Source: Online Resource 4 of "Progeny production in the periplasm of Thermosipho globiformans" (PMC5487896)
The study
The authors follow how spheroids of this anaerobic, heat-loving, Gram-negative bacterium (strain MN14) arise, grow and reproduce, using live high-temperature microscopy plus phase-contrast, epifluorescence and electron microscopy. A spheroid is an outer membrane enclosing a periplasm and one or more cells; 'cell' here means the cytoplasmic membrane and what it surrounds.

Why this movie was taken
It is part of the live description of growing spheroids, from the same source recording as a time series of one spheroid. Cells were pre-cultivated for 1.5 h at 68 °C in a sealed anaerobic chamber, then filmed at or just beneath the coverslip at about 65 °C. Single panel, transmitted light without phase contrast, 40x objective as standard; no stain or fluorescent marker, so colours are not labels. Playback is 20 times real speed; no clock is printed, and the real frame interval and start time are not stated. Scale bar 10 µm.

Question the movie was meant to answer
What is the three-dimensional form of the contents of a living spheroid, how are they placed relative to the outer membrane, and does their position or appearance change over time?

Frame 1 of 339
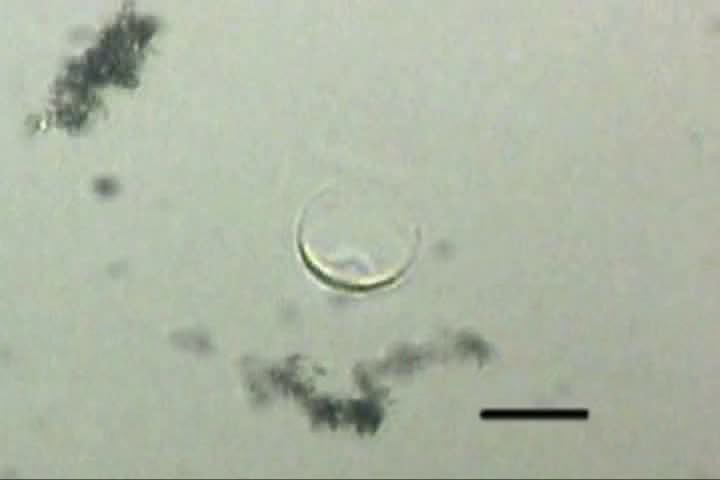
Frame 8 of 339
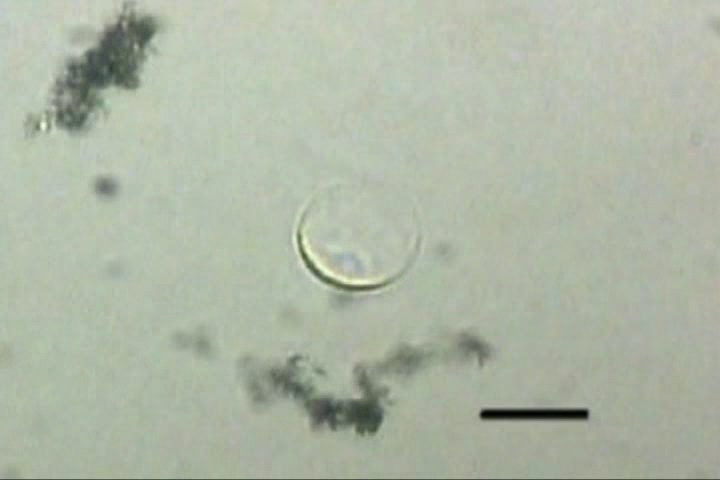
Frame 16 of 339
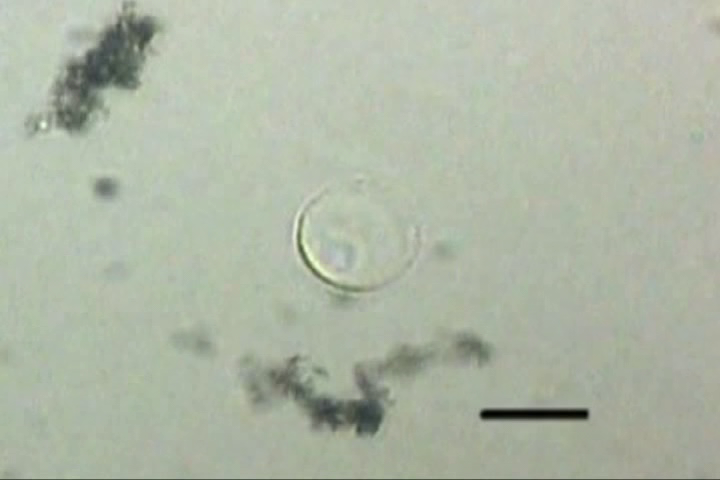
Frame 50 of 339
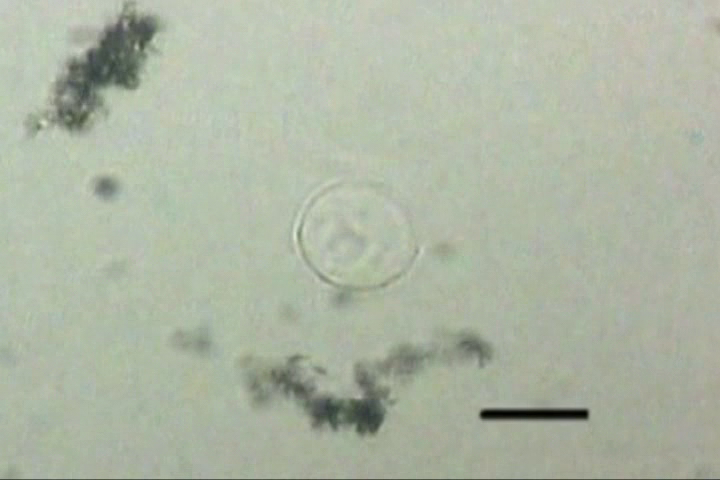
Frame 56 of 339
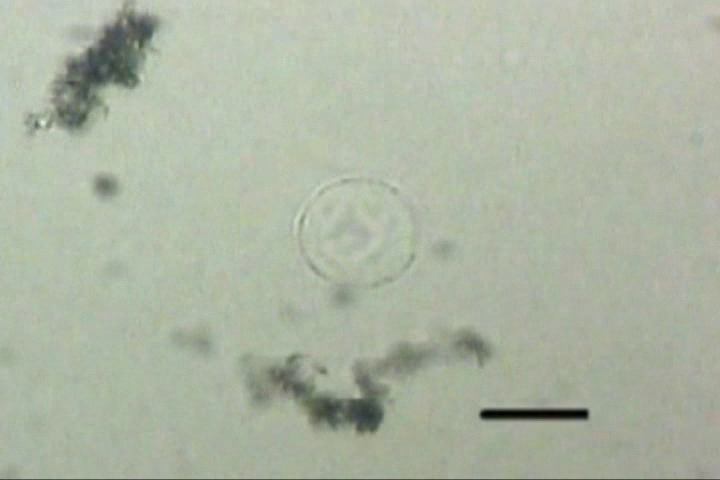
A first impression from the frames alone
The contents form one shallow bowl, and a modest tilt is enough to switch the view between patterned disc and crescent. The same contents appear as a crescent (1), a disc with a fine, nearly complete rim (56-107), an arc with a projected inner margin (126-248), and a crescent again (339). The patch lies near the centre when the rim is complete and only about half a radius from it in both crescent views. If it sits on the shell, the bowl's axis tilts by only about 30 degrees. That corrects my description of the crescents as edge-on: the movie may never show a true side view. Crescents in still images could therefore be mistaken for curved rods or for a thick mass on one side.

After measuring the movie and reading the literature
A tilting bowl-shaped cell inside a bacterial sphere
In the one swollen heat-loving bacterium filmed here, the contents switch between a patterned disc and a bright crescent in a way that fits a single, fairly deep bowl tipping by roughly 35 degrees, though the measurements do not by themselves prove the bowl shape.

A Thermosipho globiformans spheroid is a ballooned outer membrane holding a cell to one side. The first reader proposed that the crescent, disc and arc in this movie are one shallow bowl at different tilts. The evidence is one spheroid in one movie.

The changes are real. The outer membrane keeps its size and place, and nearby debris is as sharp at the first crescent as at the disc. Meanwhile the central patch moves from 0.57 of a radius off-centre to 0.05 and back to 0.51, and rim contrast falls from 143 to 33 grey levels and returns to 137. A faint inner margin on the open side retreats from about 0.86 to 0.38. Across all 13 frame groups, margin and patch move together.

The test requested was a rigid-cap fit, and its limits come first. A simple flat slide fits the positions equally well (chi-square 12.8 against 13.2), and internal pattern matching did not favour a sphere overall. What speaks against a rigid slide is that the disc would have to leave the outer membrane, whereas its bright edge stays on it. The patch also narrows in both crescents, as a tilted surface should, but by more than the model predicts. A flat-faced body with the patch on its face is rejected (chi-square 288). Contents piling up on one side are not excluded.

If it is a cap, its half-angle is 63 degrees from patch and margin, or 73 when the bright-arc width is added; its axis tilts from 4-14 degrees in the disc view to 41-51 at the end. Then the reader is right that no edge-on view is reached and that about 35 degrees suffices, but "shallow" is too weak: the depth is 0.55-0.7 of a radius. Wall thickness, concavity and cause of motion are untested, and whether the whole spheroid turns or the cell slides within it cannot be told. None of the five other movies shows a comparable tilt in the frames viewed.

The biology is already published. The authors describe a dish-shaped cell in side and frontal views and say movement in this very movie revealed its three-dimensional structure. Their 354.5-minute drawing shows an oblique bowl with its margin, and a TEM section shows a C-shape. I found no cap angle, tilt or edge-on correction in the paper as read, and nothing similar in ten searches, eight of them topical (38 and openings therein). What remains is a model-dependent refinement, so interest is low.

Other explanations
1. Focus alone turns disc into crescent: under 5%. Equal debris sharpness at frames 1 and 61 and constant OM size, while the patch moves half a radius. A small contribution after about frame 260 is not excluded.
2. A curved rod or solid lump on one side: about 5%. A nearly circular margin and a pattern across the face appear in the disc view. Against dismissing it: TEM shows thick or solid forms in other spheroids (Fig. 5d, 5e).
3. Contents flowing or piling up against one wall, a deformation rather than rigid tilt: about 10%. Fits the position data as well as the cap and would explain excess narrowing of the patch; not excluded.
4. Flat plate or flat-faced lens with the patch on its face: under 5%. Chi-square 288 vs 13 with equal assigned errors. A patch deeper inside a lens is not excluded.
5. The bowl slides along a fixed OM instead of the whole spheroid turning: same shape, different motion; cannot tell, as no OM landmark could be tracked.

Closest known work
Nearest: PMC5487896, the source (opened). Same movie and same main conclusion, a dish-shaped cell seen from different angles with an oblique drawing. Left as new: only a model-dependent cap angle and tilt, and the point that this movie's crescents are probably oblique. PMC6642908 (passages opened): Deinococcus grandis spheroplasts with an enlarged periplasm; no bowl geometry or tilt in the passages read. PMC7264237 (opening only, not opened): vacuoles in enlarged protoplasts. Kuwabara 2011 and Kuwabara & Igarashi 2012 are cited by the source but were not read.

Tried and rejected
Whole-sphere automatic margin fit locked onto the rim fringe at 0.86 and was discarded; replaced by radial profiles. Rigid-rotation pattern matching beat most mirrored controls (0.57-0.78) for frames 25-256 but not the planar slide; it failed for 321-339 (0.63 vs 0.58), so no tilt was taken from texture. Slide and flat-face models were run as rivals: flat face rejected, slide not. Patch shape at 80-104 was unstable (bootstrap ratio 0.95 +/- 0.46), so foreshortening is qualitative only. Not run, because the data do not exist here: a z-stack, a membrane stain, an OM landmark, or a second tilting spheroid.

